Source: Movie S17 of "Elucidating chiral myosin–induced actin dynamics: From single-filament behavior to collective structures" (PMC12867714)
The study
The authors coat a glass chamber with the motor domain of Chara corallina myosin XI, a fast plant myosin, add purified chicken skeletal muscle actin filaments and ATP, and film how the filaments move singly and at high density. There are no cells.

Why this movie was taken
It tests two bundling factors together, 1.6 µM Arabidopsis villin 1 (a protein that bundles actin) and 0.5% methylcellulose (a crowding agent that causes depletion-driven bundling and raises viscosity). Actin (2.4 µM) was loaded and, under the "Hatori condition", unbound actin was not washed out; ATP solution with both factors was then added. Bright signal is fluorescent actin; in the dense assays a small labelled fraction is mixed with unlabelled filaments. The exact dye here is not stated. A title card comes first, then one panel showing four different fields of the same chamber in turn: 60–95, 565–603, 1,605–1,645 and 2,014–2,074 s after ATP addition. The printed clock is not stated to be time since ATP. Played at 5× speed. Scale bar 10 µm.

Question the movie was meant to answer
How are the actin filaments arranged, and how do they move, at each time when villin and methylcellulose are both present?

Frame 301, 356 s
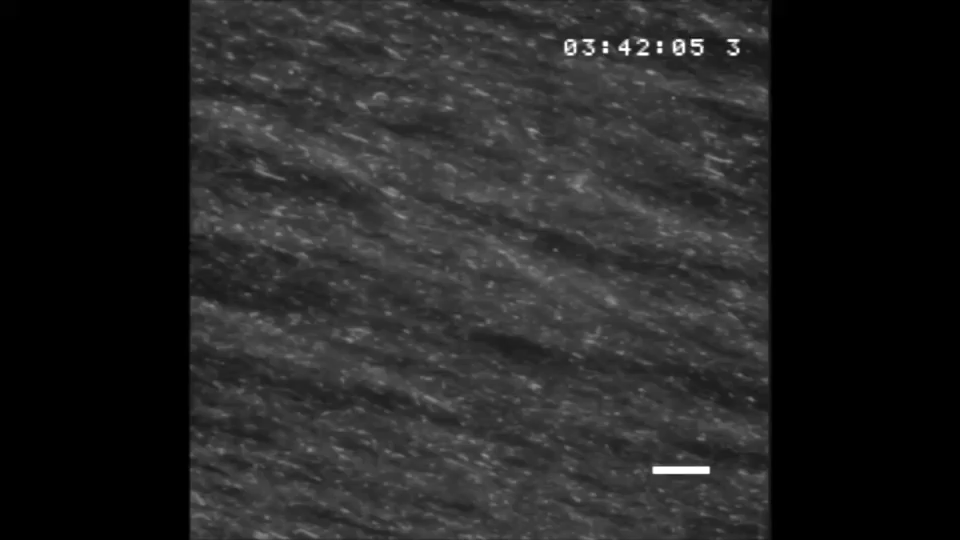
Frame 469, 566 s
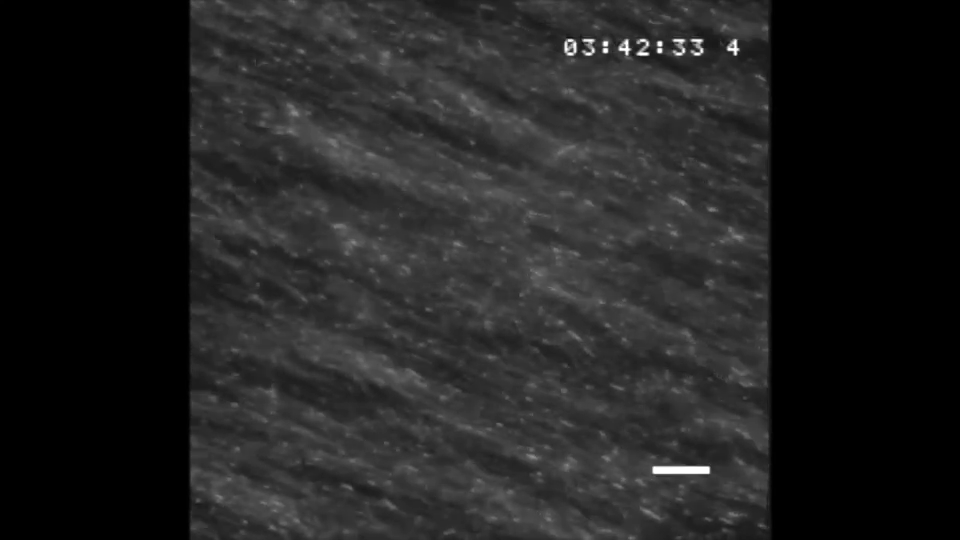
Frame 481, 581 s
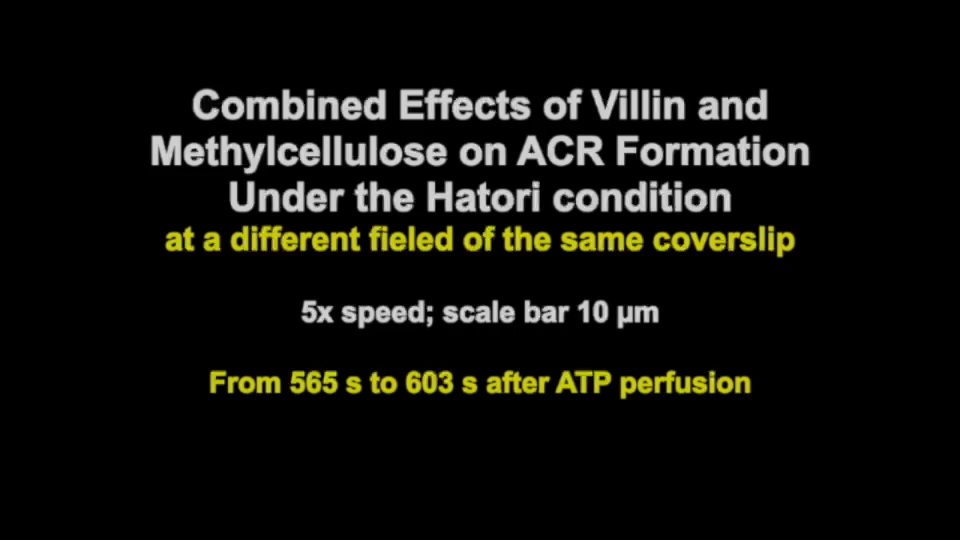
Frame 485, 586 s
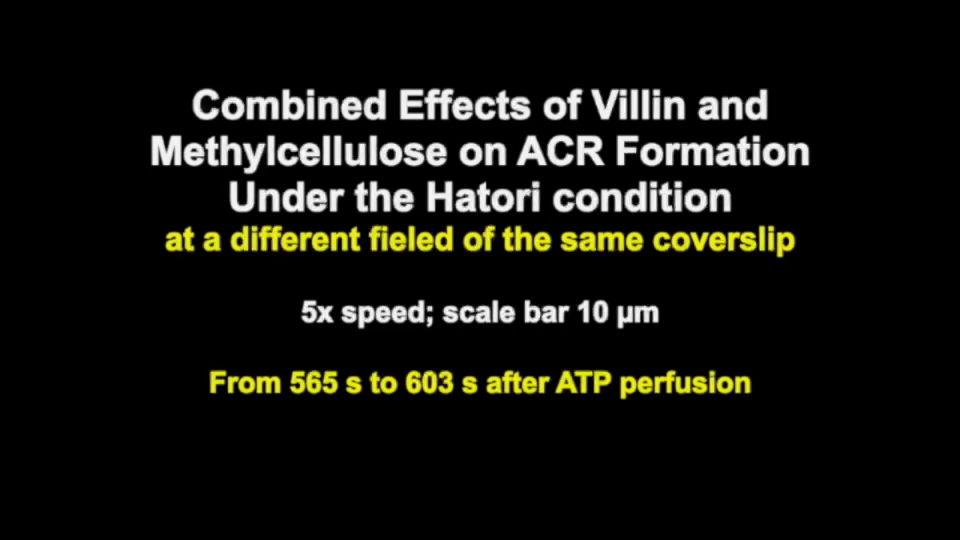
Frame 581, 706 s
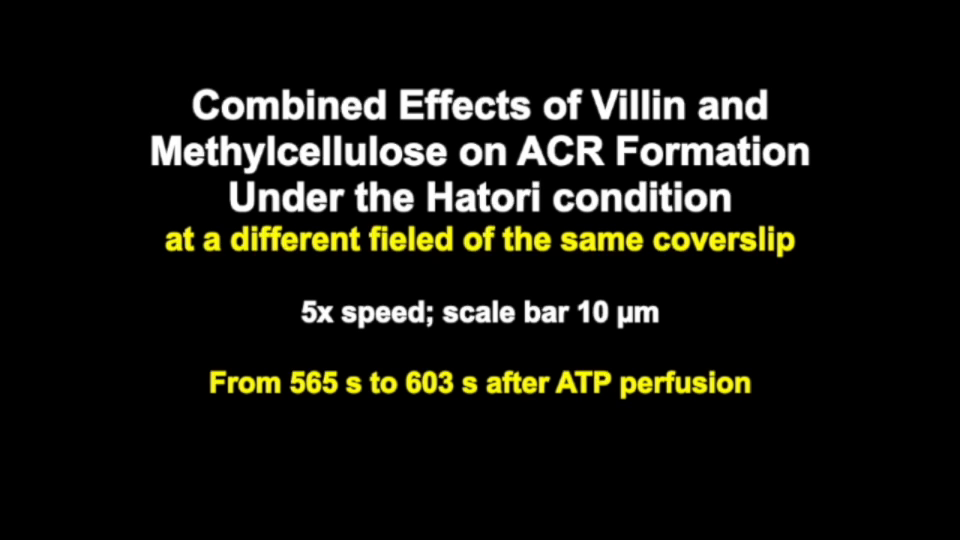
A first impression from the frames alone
With both factors, actin appears to pass from polar lanes to wide rings and then to a nearly pure population of compact rings. Seen: aligned lanes at 60–95 s, rings about 10–30 µm across at 565–603 s, wide rings beside 3–5 µm rings at 1,605–1,645 s, and about 20 rings of 3–5.5 µm with no wide ring at 2,014–2,074 s. Ring sizes in the third field fall into two separated classes rather than a continuum. Inference: wide rings look like crowded gliding with a turning bias, and compact rings look like a trap stabilised by villin and depletion acting on overlapping turns. Two distinct size classes suggest two closure mechanisms rather than smooth shrinkage. The fields differ, so the order is inferred.

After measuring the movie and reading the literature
Some compact actin rings rotate the wrong way
With villin and methylcellulose together, actin passes from lanes to wide rings to small stable rings, as the authors report, but 7 of the 23 small rings scored in this one chamber turn counterclockwise, although the authors describe these rings as turning clockwise.

Tests that could not be run come first. No field is followed between clips, no stable compact ring is seen forming, and there is no second chamber with both factors. The idea of two closure mechanisms is therefore untested, and the wide-against-compact comparison of rotation inside this movie is not significant (8 CW and 0 CCW against 16 and 7, p=0.15).

The first reader's sequence is real but already published. At 60-95 s actin runs in mostly one-way lanes. At 565-603 s there are wide rings of about 10-30 µm. At 1,605-1,645 s wide and compact rings coexist. At 2,014-2,074 s 17-19 compact rings of ridge diameter 2.2-4.6 µm remain, steady for a minute. Fig. S11 and the SI text show the same order. The two separated size classes rest on two wide rings in one field, and field 2 contains 10-12 µm rings. Wide rings were not seen to shrink smoothly: two hold small curling loops and one opens and buckles.

What the paper does not show is rotation sense by count. Of 23 scored compact rings, 7 turn counterclockwise (4 of 18 in the last field, 3 of 5 in the field before), each keeping its sense through its clip. Speeds match the clockwise rings: 1.52 and 1.43 µm/s. Aliasing would need 15-27 µm/s. Synthetic rings were read correctly, and 7 of 7 ordinary rings in Movie S2 read clockwise. The authors state that these small rings turn clockwise.

Movie S14, villin alone, gave 38 clockwise, 1 weak counterclockwise and 1 ambiguous; the difference from S17 is p=0.003, or 0.03 for the last field alone. S14 also differs in washing, possibly filament preparation, magnification and frame interval, its rings are few pixels wide, and some harmonics disagree. The difference cannot be assigned to methylcellulose.

My preferred explanation, untested, is that bundles catch their own tail in either direction, escaping the motor's bias. Minority-polarity filaments, 11% inside ordinary rings, remain a serious rival. Against my reading: the oval wide ring is mixed, the speed-diameter trend is not significant among the seven counterclockwise rings, and the comparison was chosen after looking.

Only the source paper was opened. Related work on fascin rings was recalled but not found. Scoring rotation in repeat chambers, washed and unwashed, with and without methylcellulose, would decide it.

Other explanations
1) Aliasing makes fast CW rings look CCW. Against: second and third harmonics agree; it would need 15-27 µm/s beside neighbours at about 1.4; synthetic rings of both signs are read correctly. The diameter trend within the 7 CCW rings is too weak to help. <5%.
2) Minority-polarity filaments (11% CCW lanes inside ordinary rings, source Fig. 3F text) sort into whole minority rings. For: field 1 has a minority moving the other way. Against: 7/23 exceeds 11% (p=0.01, assuming independence); S14 has 1 of 39 signed. Still open, about 30%.
3) A difference other than methylcellulose between S17 and S14 (no wash, filament preparation, time of filming) changes handedness. No test available; about 20%.
4) One mechanism with smooth shrinkage. Against: compact diameters are steady over 60 s and the one wide ring followed opens rather than contracts. For: rings of 10-12 µm exist in field 2. About 15%.
5) Field-to-field difference instead of time. Against: Fig. S11 shows six times in the same order. About 10% for the sequence.
6) Authors' reading: villin restores villin-like small CW rings. Fits size (S14 median about 4.4 µm, S14 scale bar read by eye), not handedness.

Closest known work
PMC12867714 (opened; the source, and the only paper opened): same sequence, sizes and stability. What is left as new is only that 7 of 23 compact rings turn CCW.
Abstract openings only, not opened: PMC9894751 (microtubules gliding in an actin nematic, chirality control), PMC9095588 (actin gliding on a sphere), PMC10646037 (myosin IC rotation of actin), PMC2443286 (methylcellulose bundling of actin). None of the openings mentions mixed-handed compact actin rings.
Recalled, untested: actin-fascin rings on muscle myosin (Schaller et al. 2011). The search did not find it. If those rings turn both ways, bundle closure in either direction is already known for a non-chiral motor.

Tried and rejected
Automated hole detection in field 2 gave spurious rings from gaps between strands; only clear ones are quoted. Raw first-harmonic rotation was unreliable in the smallest rings; second and third harmonics after removing the static part were used. The first wide-ring test gave zero shift for the oval, the large ring and the field 3 ring because static texture dominated; after removing it 8 of 9 favoured CW and the oval stayed mixed. Excluded: knotted ring (382,327) and tangled objects in field 3. CW and CCW rings do not differ in diameter (p=0.42). Ring brightness rises with diameter in field 4 (rho 0.95, n=19), but blur and saturation are not excluded, so no filament number is claimed.

